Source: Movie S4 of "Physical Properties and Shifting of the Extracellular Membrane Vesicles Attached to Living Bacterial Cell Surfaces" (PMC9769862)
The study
The authors use live-cell fluorescence and high-speed atomic force microscopy (AFM) to study how MVs bind to and deliver a hydrophobic quorum-sensing signal to living Paracoccus denitrificans. For phase imaging, AHL reporter cells (no pdnI signal synthase, gfp reporter plasmid) on poly-L-lysine-coated mica are incubated with isolated MVs (1.1 × 10^8 particles/mL) for 45 min, rinsed and scanned in PBS.

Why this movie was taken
To follow the physical properties of single MVs on a cell over time. Each panel is a 3D view of a small area around one MV; the text says the two were recorded simultaneously in the same scanning area. Panel labels are the authors' class names. Vertical axis and colour show AFM phase shift (degrees), not height: purple is low tip adhesion, red to yellow high, taken mainly as surface hydrophobicity. The vertical scales differ between panels. x and y are in nm. 2 s per frame; printed clock 0 to 62 s. Pixel number is unsure (legend 250 × 250, Methods 200 × 200).

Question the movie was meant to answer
How does the phase shift of each MV, relative to the surrounding cell surface, behave over time?

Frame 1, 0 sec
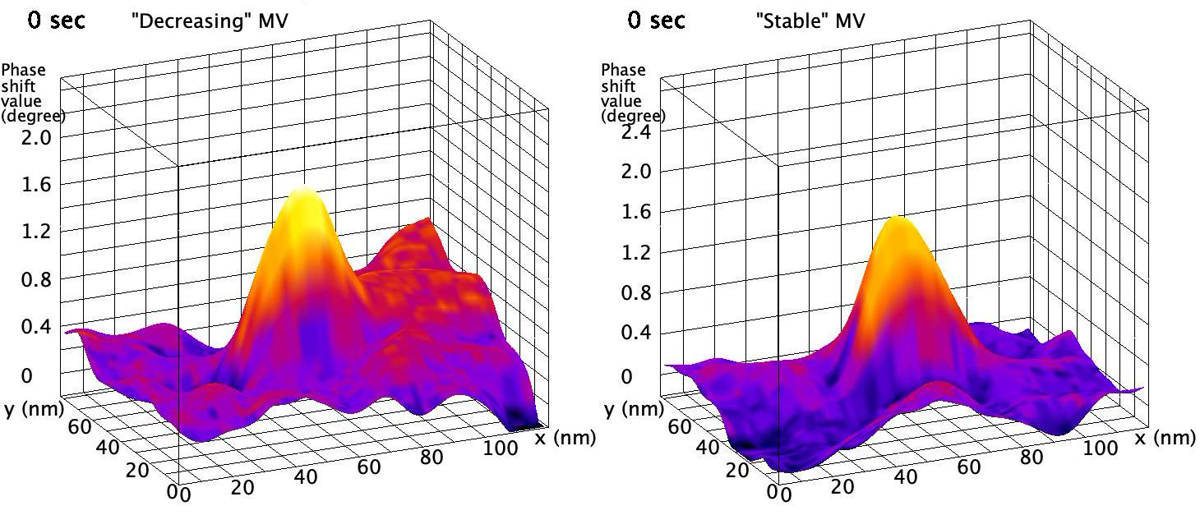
Two membrane vesicles (MVs) sit on a living *Paracoccus denitrificans* cell as small patches more adhesive, and so probably more hydrophobic, than the envelope around them. In this Gram-negative bacterium, MVs are known to carry the long-chain acyl-homoserine lactone C16-HSL, a signal too hydrophobic to travel easily through water. A vesicle that binds another cell can hand the signal over, and the receiver's regulator then switches on target genes. These cells lack the synthase PdnI, so their signal must come from added MVs. Binding happened during the 45 min incubation; the movie probes what follows, whether a bound MV keeps its distinct surface or comes to resemble its host.

At the start both MVs are distinct: each peaks at very roughly 1.5 degrees or more, while most of the nearby envelope lies within a few tenths of zero. Because the vertical axis is phase, these peaks show contrast in surface properties, not how far the vesicles protrude. The envelope is itself uneven: beside the "Decreasing" MV lies a more adhesive region, perhaps a local difference in lipid, lipopolysaccharide or protein, whereas the "Stable" MV has a more uniform surround. Nothing yet separates their fates, and neither signal transfer nor the gene response can be seen here.

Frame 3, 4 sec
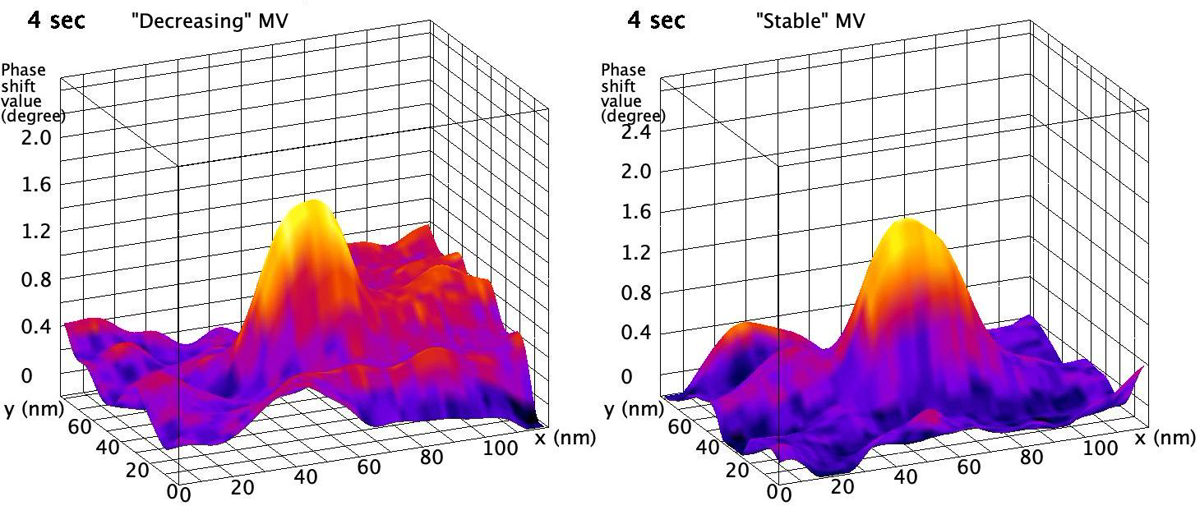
Both MVs stay attached and keep surfaces distinct from the host envelope, so neither shows any sign of blending into it over these 4 s. The "Decreasing" MV ends slightly lower and blunter, while the "Stable" MV rises at 2 s, then falls back and looks broader. These shifts of a tenth or two of a degree probably reflect scan-to-scan variation in tip contact plus small movements of a soft vesicle, so they are not yet a trend.

The envelope varies as much: a modest adhesive patch appears at the edge of the "Stable" MV's surround at 4 s, making that surround less uniform than it first looked. In contrast, the more adhesive region beside the "Decreasing" MV persists through every scan. The paper's wider phase map of the same scan shows why: this vesicle sits at the margin of a broad adhesive zone covering one end of the cell, so the region is the fringe of a large-scale difference in the envelope or its stiffness rather than a small patch. In *E. coli*, an abundant outer-membrane protein, OmpA, shows no long-range diffusion (PMC3637615), so such a zone could plausibly last.

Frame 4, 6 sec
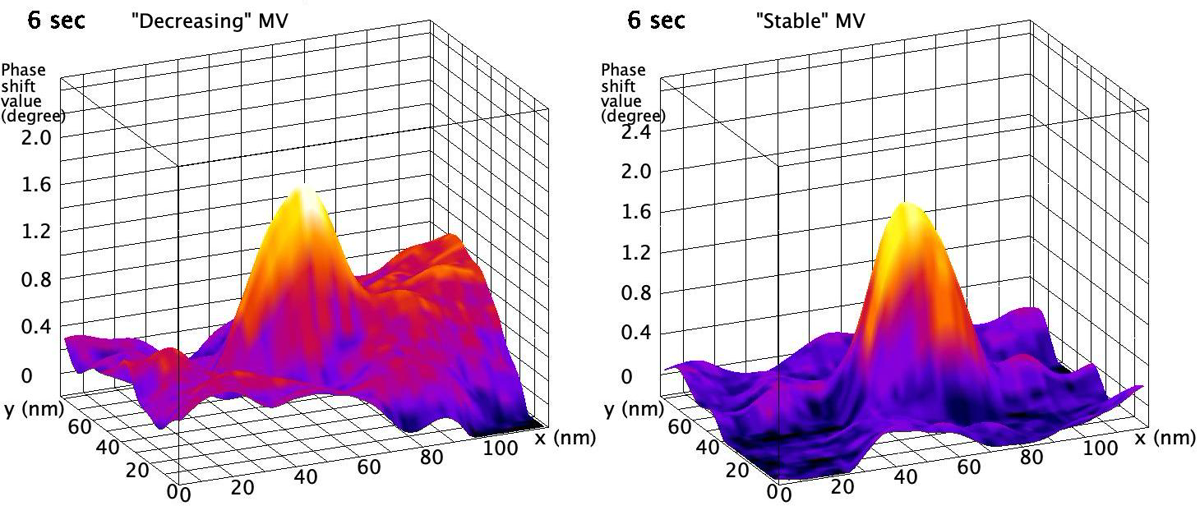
Both MVs keep a surface more adhesive than the host envelope, and the small losses seen at 4 s reverse. The "Decreasing" MV regains a sharper, slightly higher peak, and the "Stable" MV narrows and rises by about a tenth or two of a degree. Lipid or C16-HSL steadily leaving a vesicle should not undo itself within one scan, so this supports the earlier reading that a soft vesicle shifting under the tip causes these swings.

The adhesive patch at the edge of the "Stable" MV's surround has gone, so it was probably a brief contact effect or a mobile surface molecule rather than a lasting domain. The more adhesive envelope beside the "Decreasing" MV remains, though its outline changes, and still meets that vesicle's flank. That vesicle therefore has less contrast on this side, but nothing yet shows material passing between them.

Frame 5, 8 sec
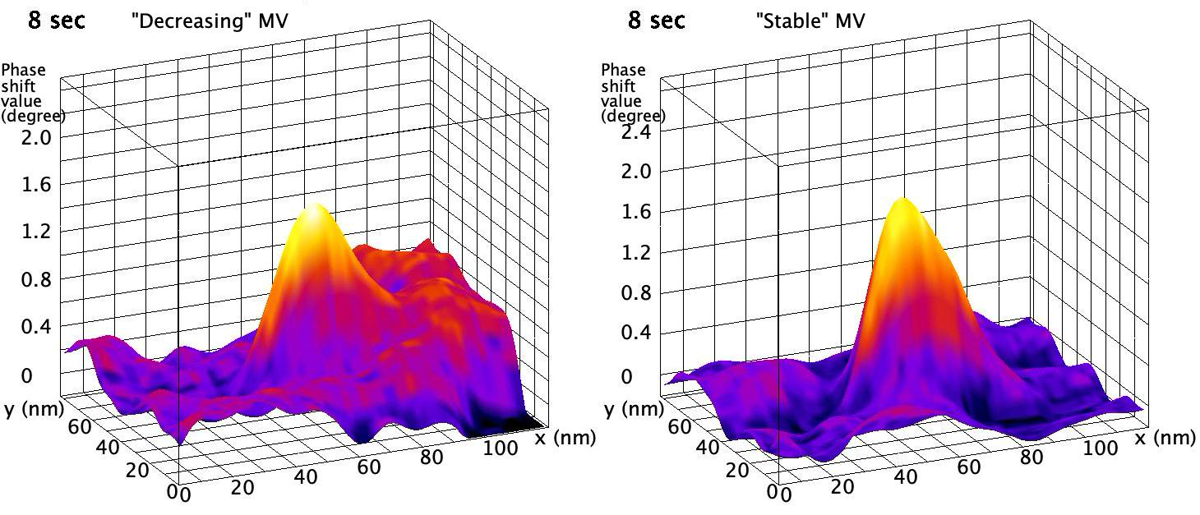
Both MVs remain bound and distinct from the host envelope, with no clear divergence yet. The "Decreasing" MV's peak drops by about a tenth of a degree, no more than its earlier swings. Parts of the envelope around it also become less adhesive, so its contrast with the host, the measure that matters here, has probably changed less than the peak alone suggests. A shared drop like this would fit a change in tip contact better than cargo leaving the vesicle.

The "Stable" MV holds its peak, but one flank now slopes more gently, probably because a soft, fluid vesicle was deformed or nudged by the tip.

The adhesive region beside the "Decreasing" MV persists but now contains a less adhesive dip. It may therefore be a cluster of smaller patches whose surface molecules rearrange, rather than one uniform domain, although a single scan cannot exclude noise.

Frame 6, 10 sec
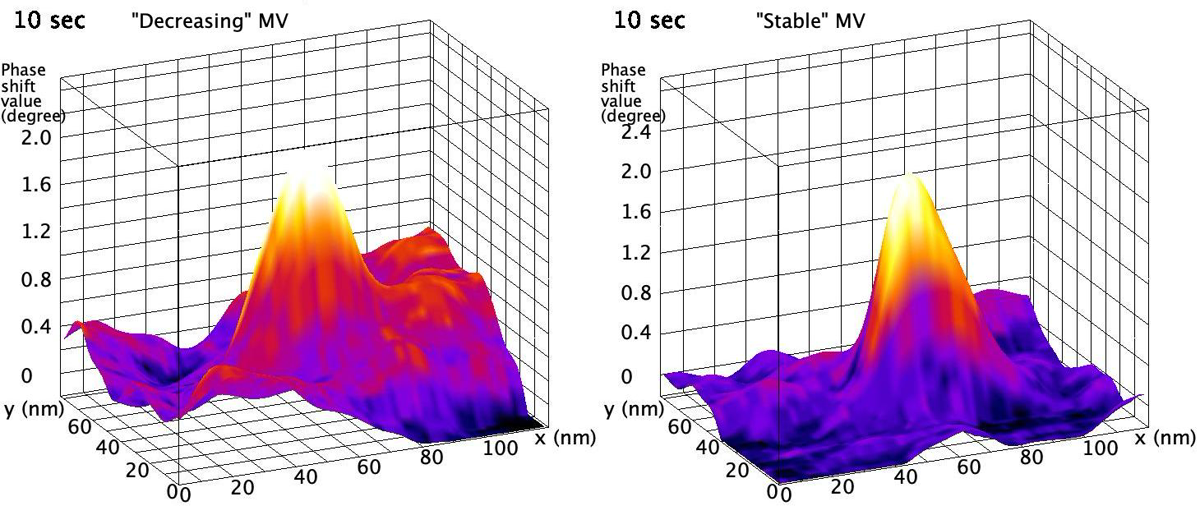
Both MVs become more adhesive together in a single scan, so their contrast with the host grows rather than fades. The "Stable" MV rises by about 0.2 degree. The "Decreasing" MV rises more, probably by at least a third of a degree, although its top is too pale against the background for an exact reading. Its drop at 8 s has reversed, so it was not the start of a decline. Two separate vesicles are unlikely to gain hydrophobic material at the same moment, so a change in tip contact is more likely, and it could show most on the stickiest surfaces. It is not a change everywhere, however: the envelope around the "Stable" MV stays low and even falls slightly along its near edge, and the paper's wider phase map of the same scan shows another bright particle on this cell with hardly any rise.

Beside the "Decreasing" MV, the adhesive envelope region persists and its dip has largely filled, so that dip was probably transient. This vesicle's base also looks broader and merges with its surround, perhaps because its membrane flattened or shifted, but this does not show fusion or C16-HSL transfer.

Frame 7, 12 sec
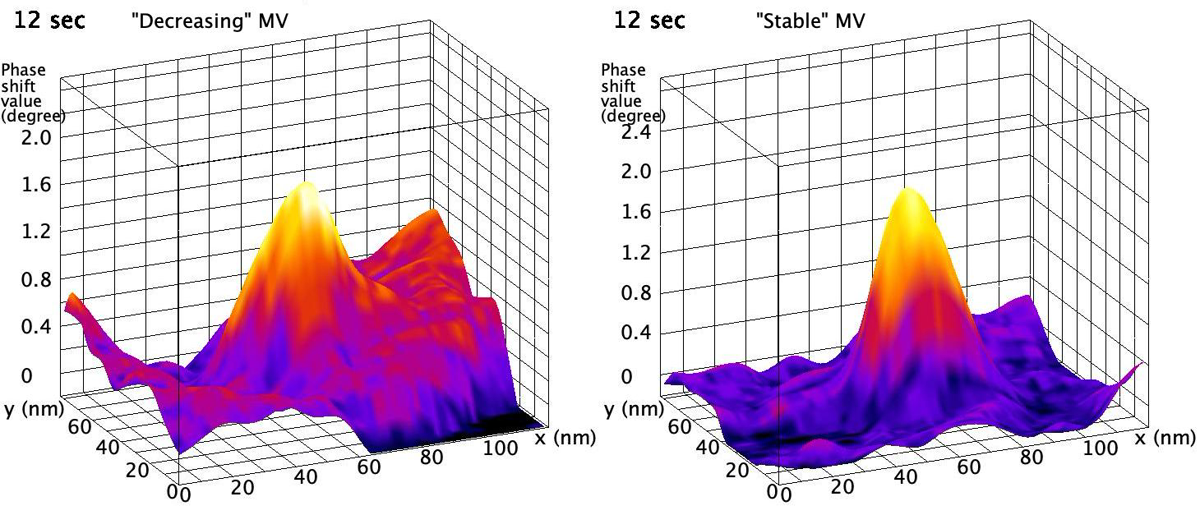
Both MVs give back the adhesion they gained at 10 s, so that rise was a passing fluctuation. The "Stable" MV falls by about 0.15 degree and becomes more rounded, while the "Decreasing" MV falls by perhaps a quarter of a degree to near its starting level. Two separate vesicles rising and falling together again favours a shared change in tip contact over loss of lipid or C16-HSL from either one.

The host envelope does not simply follow. Around the "Decreasing" MV it becomes more uneven: the far part of the adhesive region and an opposite corner gain one or two tenths of a degree, while the near edge drops. This vesicle therefore stands out less from its most adhesive neighbours, partly because the host surface changed. Mobile envelope molecules or local tip contact could explain this, and one scan cannot tell them apart. The "Stable" MV still stands on a mostly low-adhesion surround, so its contrast remains strong.

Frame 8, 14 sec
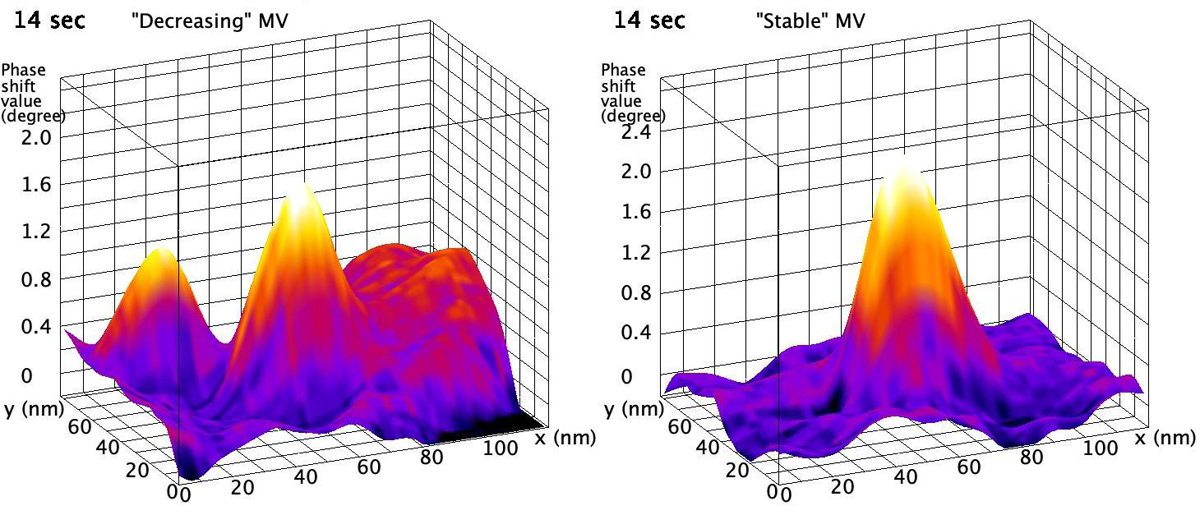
The host envelope beside the "Decreasing" MV gains a second compact adhesive patch within one scan. It peaks at roughly a degree, well above earlier envelope flicker, and a less adhesive valley separates it from the MV, which stays in place. The edge of the envelope on that side was already raised at 12 s and is now lower, so a patch probably slid inward. It could be another small vesicle or a mobile cluster of hydrophobic envelope molecules. Material picked up by the tip is also possible; its persistence will help decide.

The "Decreasing" MV keeps its visible height, although its pale tip may hide a small rise. The older adhesive region on its other flank flattens but persists.

The "Stable" MV gains about a quarter of a degree and broadens, while parts of its surround fall, so its contrast increases. Because its partner shows no clear matching rise, shared tip contact explains this swing less well than at 10 s; local deformation of this vesicle is plausible.

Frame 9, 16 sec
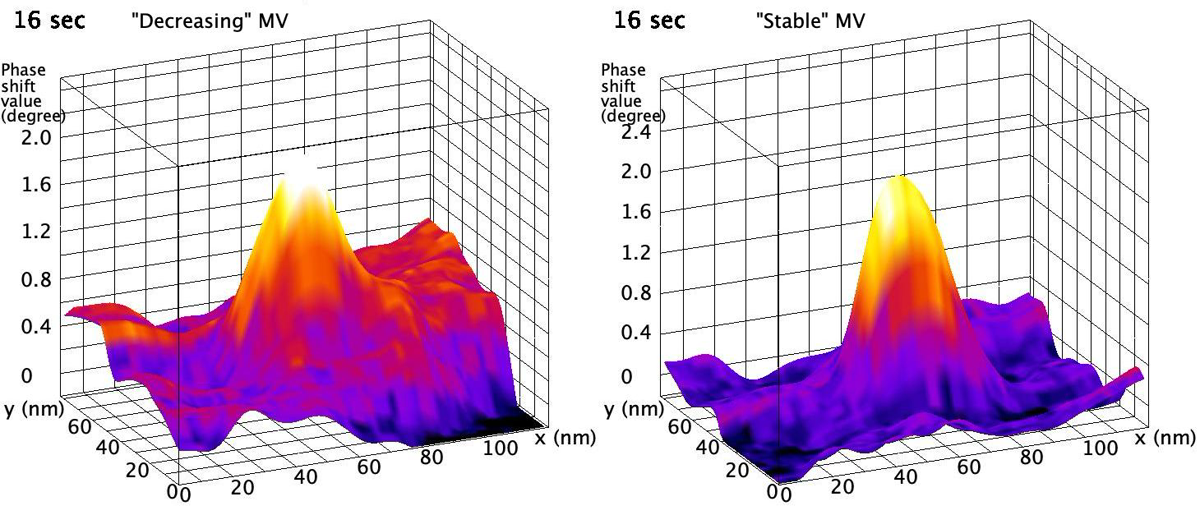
The envelope beside the "Decreasing" MV loses the compact adhesive patch that appeared at 14 s, leaving only a raised strip of roughly half a degree at the edge. Such a short stay argues against a second firmly bound vesicle. A loosely held particle or mobile cluster that slid back toward the edge would fit, as would material briefly caught by the tip.

The "Decreasing" MV itself becomes more adhesive, by perhaps two tenths of a degree, and broader at its top. Much of the envelope at its foot rises too, so its contrast with the host grows less than its peak suggests. The vesicle and nearby envelope rising together looks more like altered local tip contact than transfer: cargo passing to the host should lower the vesicle as the envelope rises.

The "Stable" MV instead slips by about a tenth of a degree and narrows, over a surround that is still mostly low. A tip change shared equally by both vesicles cannot explain these opposite swings, and neither yet shows a lasting trend.

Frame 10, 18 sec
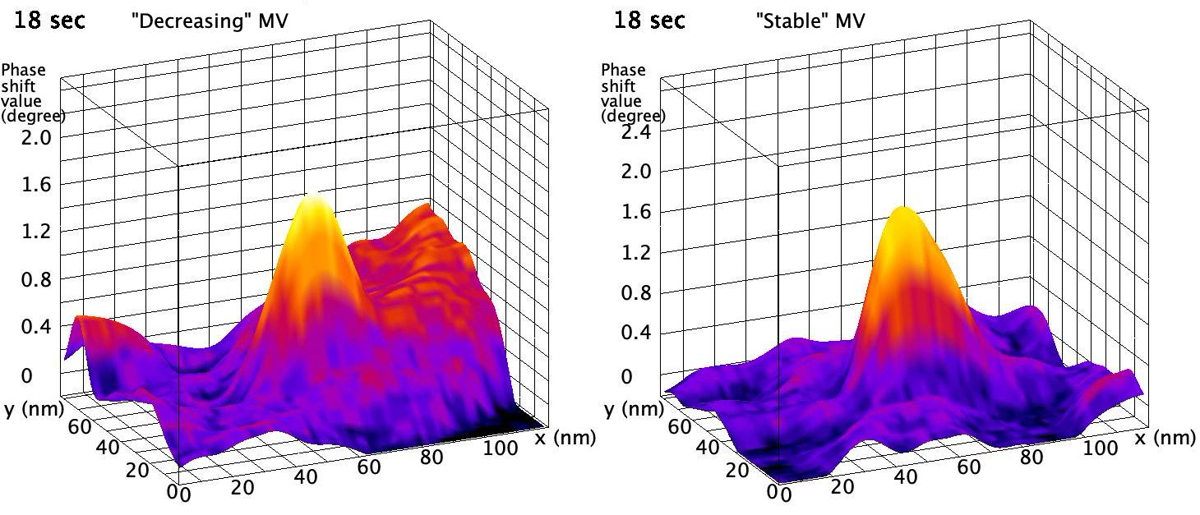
Both MVs lose adhesion together in this scan, each falling by about 0.3 degree, yet both stay attached and clearly distinct from the host envelope. The "Decreasing" MV more than loses its gain at 16 s and narrows at its top. The "Stable" MV continues the small slip seen then. Two separate vesicles losing similar amounts within 2 s could again reflect tip contact rather than both releasing C16-HSL or lipid at once. Another bright particle on this cell does not fall in the paper's wider phase map, so the change is not shared by everything under the tip. One scan is too short to call a decline.

The host envelope does not fall evenly. At the foot of the "Decreasing" MV it becomes less adhesive, while the persistent region on its far flank gains one or two tenths of a degree, so the vesicle stands out less from that side. This pairing could suggest material passing to the host, but the "Stable" MV drops just as much with only slight rises around it. That vesicle's flank now slopes more gently on one side, probably because it deformed or shifted under the tip.

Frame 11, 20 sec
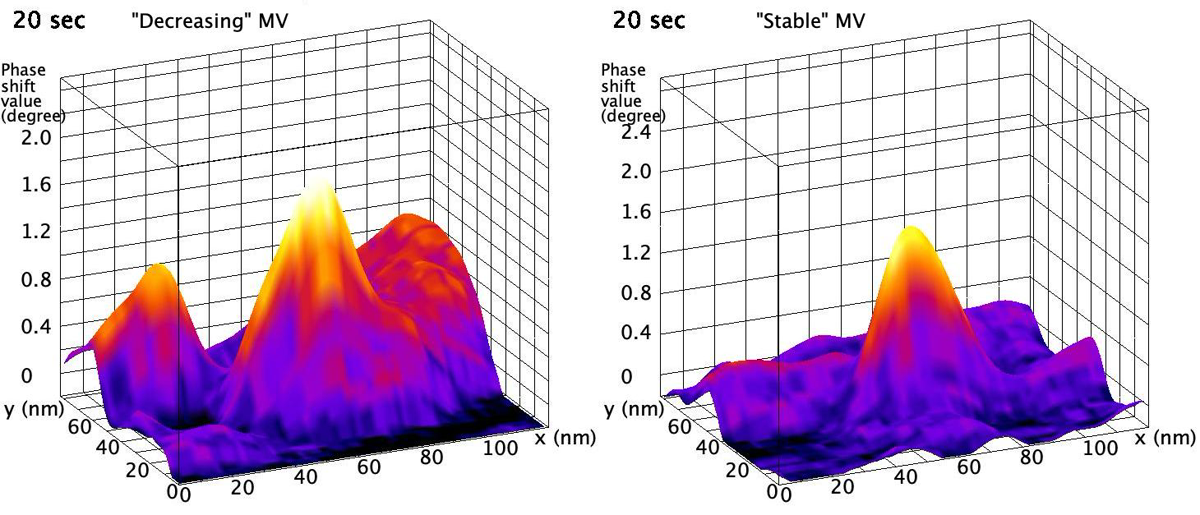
The adhesive patch beside the "Decreasing" MV returns as a separate peak of roughly a degree, after lying as a low strip at the edge of the envelope at 18 s. Its return to nearly the same place makes a brief tip artefact less likely and weakens my 16 s argument against a second vesicle: a loosely tethered vesicle or mobile envelope cluster moving in and out of this area would fit. Little movement of the main MV suggests that drift of the whole cell is not the sole cause.

The "Decreasing" MV recovers at least a little and its base broadens. A strip of very low phase, below zero, now runs along the foot of its near side. The paper's wider phase map of the same scan identifies this as the cell's outline, a low-phase rim that has been coming closer to the vesicle while the spacing between the two MVs stays the same. The cell has probably rocked, or its edge is being traced differently, so this is not a chemical change in the envelope beside the vesicle. The "Stable" MV loses roughly another 0.2 degree and narrows, making several successive losses since 14 s. Despite the class names, this vesicle is currently the one declining, probably within its normal fluctuation, and it remains clearly distinct from its low-adhesion surround.

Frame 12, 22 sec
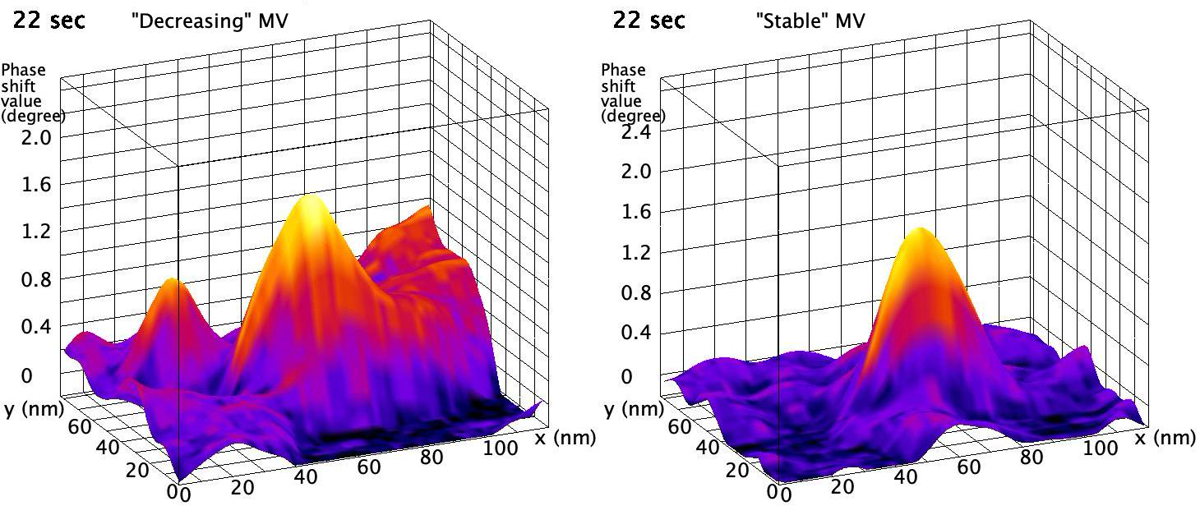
The second adhesive patch beside the "Decreasing" MV persists for a second scan and now stands as an isolated peak, with low envelope on the side where it had sloped to the edge. It weakens only slightly and lies a little closer to the MV. This further favours a loosely held small vesicle or mobile envelope cluster over brief tip contamination. The patch and MV shift toward each other, so drift of the whole cell cannot alone explain this.

The low-phase rim at the cell's outline comes closer still and now lies along most of the vesicle's near side, so contrast there compares the vesicle with the cell's edge rather than with ordinary envelope. The "Decreasing" MV loses about a tenth of a degree at most, while its opposite flank broadens into the persistent adhesive region, whose nearer part rises. Its contrast falls on this side, as early blending with the host might look, but earlier losses of this size reversed and C16-HSL transfer is not shown.

The "Stable" MV holds its peak and widens at its base over a low surround, so its run of losses pauses, consistent with normal fluctuation.

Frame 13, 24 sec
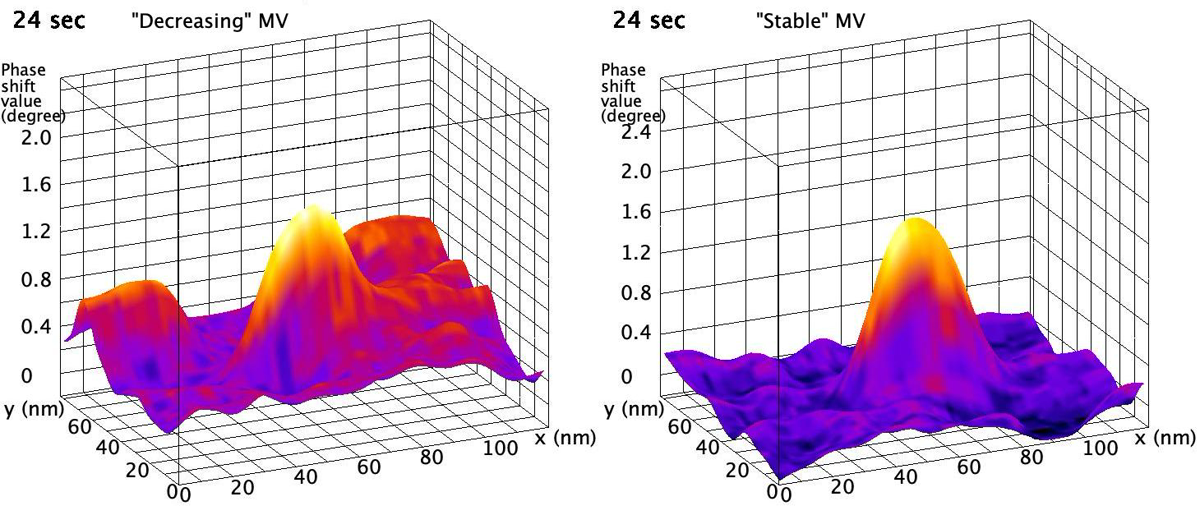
The cell's outline abruptly withdraws from beside the "Decreasing" MV. The strip near or below zero along its near side vanishes within one scan, leaving envelope at a few tenths of a degree there. In the paper's wider phase map the low-phase rim retreats to more than twice its previous distance from the vesicle, while the two MVs keep the same spacing. The likeliest cause is that the cell rocked or that the tip began tracing more of its flank. Hydrophobic material spreading from the MV would not be expected to move the whole rim, so this rise is not evidence of blending.

The vesicle's summit sits roughly a tenth of a degree lower but appears paler, so its true change is uncertain. The adhesive region on its other flank shows no matching gain, and the vesicle remains clearly distinct from its host.

The second patch becomes a lower, broader ridge reaching the edge of the area. Its approach to the MV at 22 s therefore did not continue, which fits a loosely held, mobile structure.

The "Stable" MV gains about a tenth of a degree and broadens over a still-low surround. A uniform phase offset therefore cannot explain the change around its partner.

